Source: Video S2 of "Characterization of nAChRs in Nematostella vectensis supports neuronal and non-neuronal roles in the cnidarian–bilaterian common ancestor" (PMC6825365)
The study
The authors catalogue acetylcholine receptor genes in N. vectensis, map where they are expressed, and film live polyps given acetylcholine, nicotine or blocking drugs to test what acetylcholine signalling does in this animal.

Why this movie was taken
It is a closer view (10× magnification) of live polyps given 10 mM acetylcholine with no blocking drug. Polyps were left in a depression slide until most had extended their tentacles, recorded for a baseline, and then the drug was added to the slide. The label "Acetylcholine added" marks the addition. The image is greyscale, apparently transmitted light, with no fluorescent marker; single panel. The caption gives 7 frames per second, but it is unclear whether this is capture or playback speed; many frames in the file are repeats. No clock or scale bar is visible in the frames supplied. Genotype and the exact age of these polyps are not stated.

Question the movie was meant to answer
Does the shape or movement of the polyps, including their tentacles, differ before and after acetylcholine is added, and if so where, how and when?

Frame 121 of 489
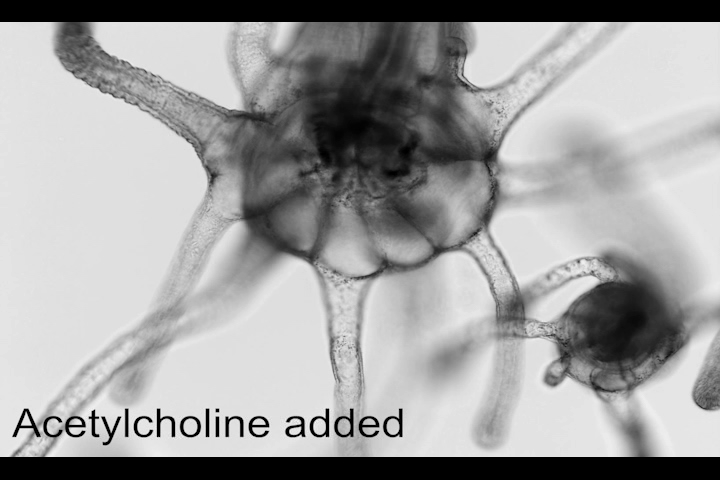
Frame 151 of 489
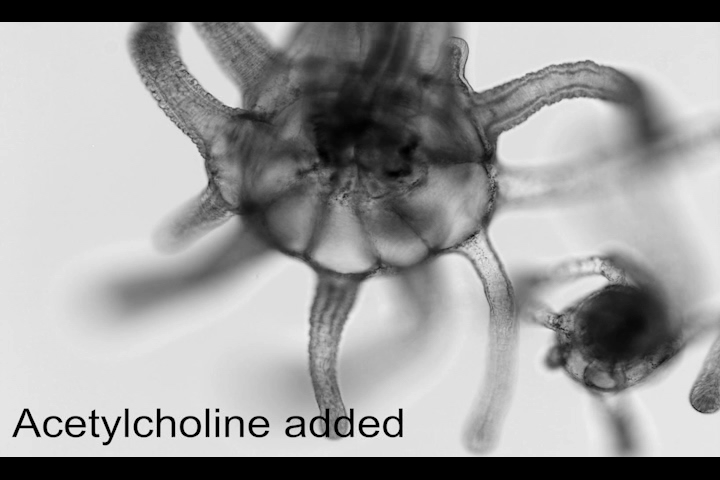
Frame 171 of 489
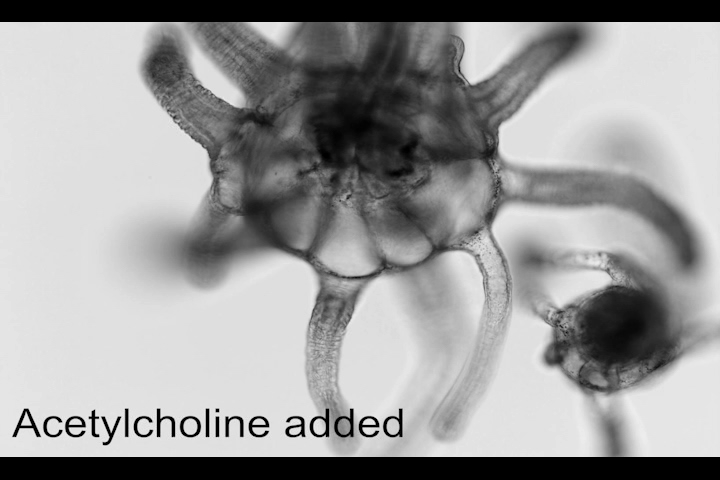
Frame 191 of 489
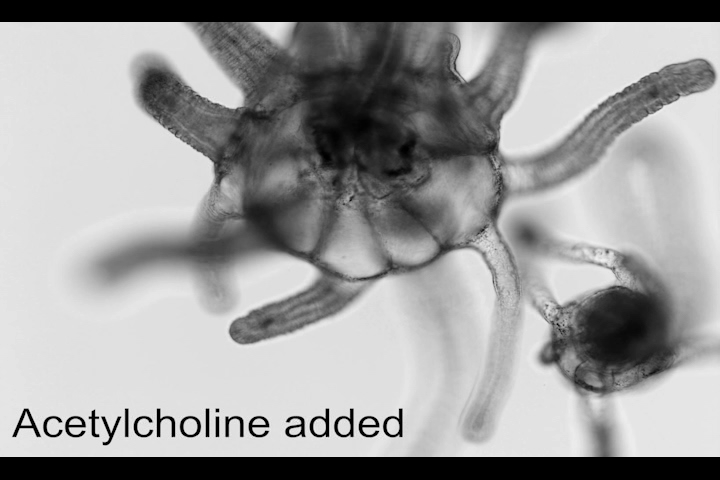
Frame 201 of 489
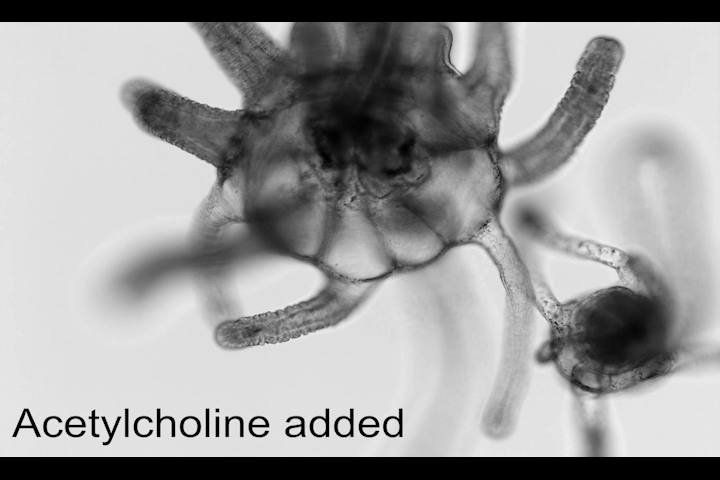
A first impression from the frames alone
The smaller polyp turns steadily, by well over a quarter turn, after acetylcholine, while its baseline orientation is nearly fixed. Seen: in baseline the short stub lies on the underside of the head and barely changes bearing. After the label it moves to the side facing the large polyp (about frames 171-291), then up past it (361-481), roughly 110-125 degrees in all by eye. The tentacle with the dark inclusion starts on the far lower side, then points down (171-201), and finally points toward the large polyp (451-481). The tentacle that first faced the large polyp ends on the opposite upper side. All turn in the same sense, so this is rotation of the crown and not separate tentacle swings. The notes say this head hardly moves, so they missed it. Late in the movie the large head turns slightly the opposite way, which argues against one uniform rotation of stage or field. Inference: possible causes are ciliary drive by the ciliated ectoderm (free young Nematostella can move by cilia), twisting of the column, or drift from fluid stirred by the addition. A drug-evoked change in ciliary or column activity would be a response separate from tentacle contraction.

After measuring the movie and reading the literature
Small anemone was already turning before the drug
One small sea anemone polyp turns by more than a third of a circle during the film, but it was already turning the same way at a similar speed before acetylcholine was added, so the film does not show that the drug started the turn.

What cannot be tested comes first: these files hold no medium-only addition at 10x, no beads and no animal with cilia or muscle arrested, so neither the motor nor a drug effect on turning rate can be settled.

The first reader saw something real but misplaced its start. In this film of Nematostella polyps given 10 mM acetylcholine, one of the two heads, the smaller, is seen nearly end-on. Its stub, pigment spots and neighbouring tentacles travel round together, clockwise on screen, without changing order. Over the 49 distinct images the stub base turns from 20 to 143 degrees, and registration of the head disc, which uses no chosen landmark, gives 130-133 degrees. The crown turns as a whole.

The claim that the baseline is nearly fixed fails. Over the ten steps before the label this head turned about 24 degrees the same way, none backwards. The rate was 2.4 degrees per image before and 2.7-2.9 after by registration; the hand-measured stub tip gives 2.43 before and 2.36 after. The baseline fills only 11 of 49 images, which makes it easy to miss.

Some measurements lean the other way. With the wider disc, 27 of 27 later windows turn more than the one baseline window; with the narrower disc only 17 of 27 do. Circular shifts give differences as large in 6 and 11 of 23 cases, so this is within slow fluctuation. There is an excess of 6-8 degrees at the addition, with a change of tilt and focus. The larger head does not turn in baseline and turns about 28 degrees anticlockwise afterwards. This excludes a rotating stage, but it is also a turn seen only after the label.

Other movies show that turning needs no acetylcholine. In the medium-only film, 5 of 8 tracked columns turn by 13 degrees or more before anything is added. Of two end-on polyps elsewhere, the one in Video S3 turns roughly 110 degrees, by eye, before acetylcholine and later reverses; the one in Video S1 turns little.

The simplest account for the smaller polyp is spontaneous reorientation already under way. Side-to-side head movement and bending are described for undrugged Nematostella (PMC4476465); only the measured end-on turn is left as new. The source paper's figures of drug assays score tentacle, radial and peristaltic contractions, never orientation.

Verdict: rotation confirmed in 1 of 2 heads, quiet baseline refuted, drug-evoked onset not supported, a modest drug effect on rate or direction untested.

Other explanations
1) Drug STARTED the turn: under 3%; baseline turning in the same sense came out against it.
2) Drug changed an existing turn or that of neighbours: about 10-12%. For: faster 80 px rate, large head's late turn, S3 reversal. Against: hand slopes without a rise, circular shifts 6/23 and 11/23, medium-only turning.
3) Stage, camera or field rotation: under 2%; the two heads differ in baseline and oppose each other later.
4) Fluid stirred by the addition: cannot start the turn; may explain the 6-8 deg at f106-f126 (about 50% for that part) and cannot be excluded for the large head. Slow passive drift already present before addition is not excluded either (about 8%), as there are no beads.
5) Cilia versus column muscle: cannot be told apart.
6) Landmark swap: under 3%; the landmark-free registration gives the same total.
7) Out-of-plane tilt mimicking rotation: contributes near the addition, but cannot give a 130 deg turn of the whole crown.

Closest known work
Nearest: PMC4476465 (opened): undrugged Nematostella show head movement from side to side, body bending and peristalsis. Same: spontaneous reorientation. Differs: no axial crown rotation in the passages read, no drug. What is left as new is only one measured end-on turn of about 130 deg, and a second seen by eye in S3. PMC6825365 (source, opened): tentacle contraction and unchanged peristalsis, no turning. PMC13111671 (opened): cilia-driven surface currents on cnidarian polyps, no whole-polyp rotation in the passages read. PMC13499137 (opened): swimming of Nematostella larvae and early polyps, no acetylcholine link in the passages read.

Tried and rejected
Coarse 1-deg registration was replaced by sub-degree registration at two radii. Field rotation was tested on the large head and rejected. Drug onset was tested by pre and post slopes and rejected. A change of rate was tested with sliding windows and circular shifts: inconclusive. Column tracking in S1 and S3 returned 0 deg on the static arrows, a check for false drift. The upright S1 polyp showed little net turning. The first imaging script failed and gave no data. File frames repeat tenfold and steps alternate small and large, so no rate per second is given.

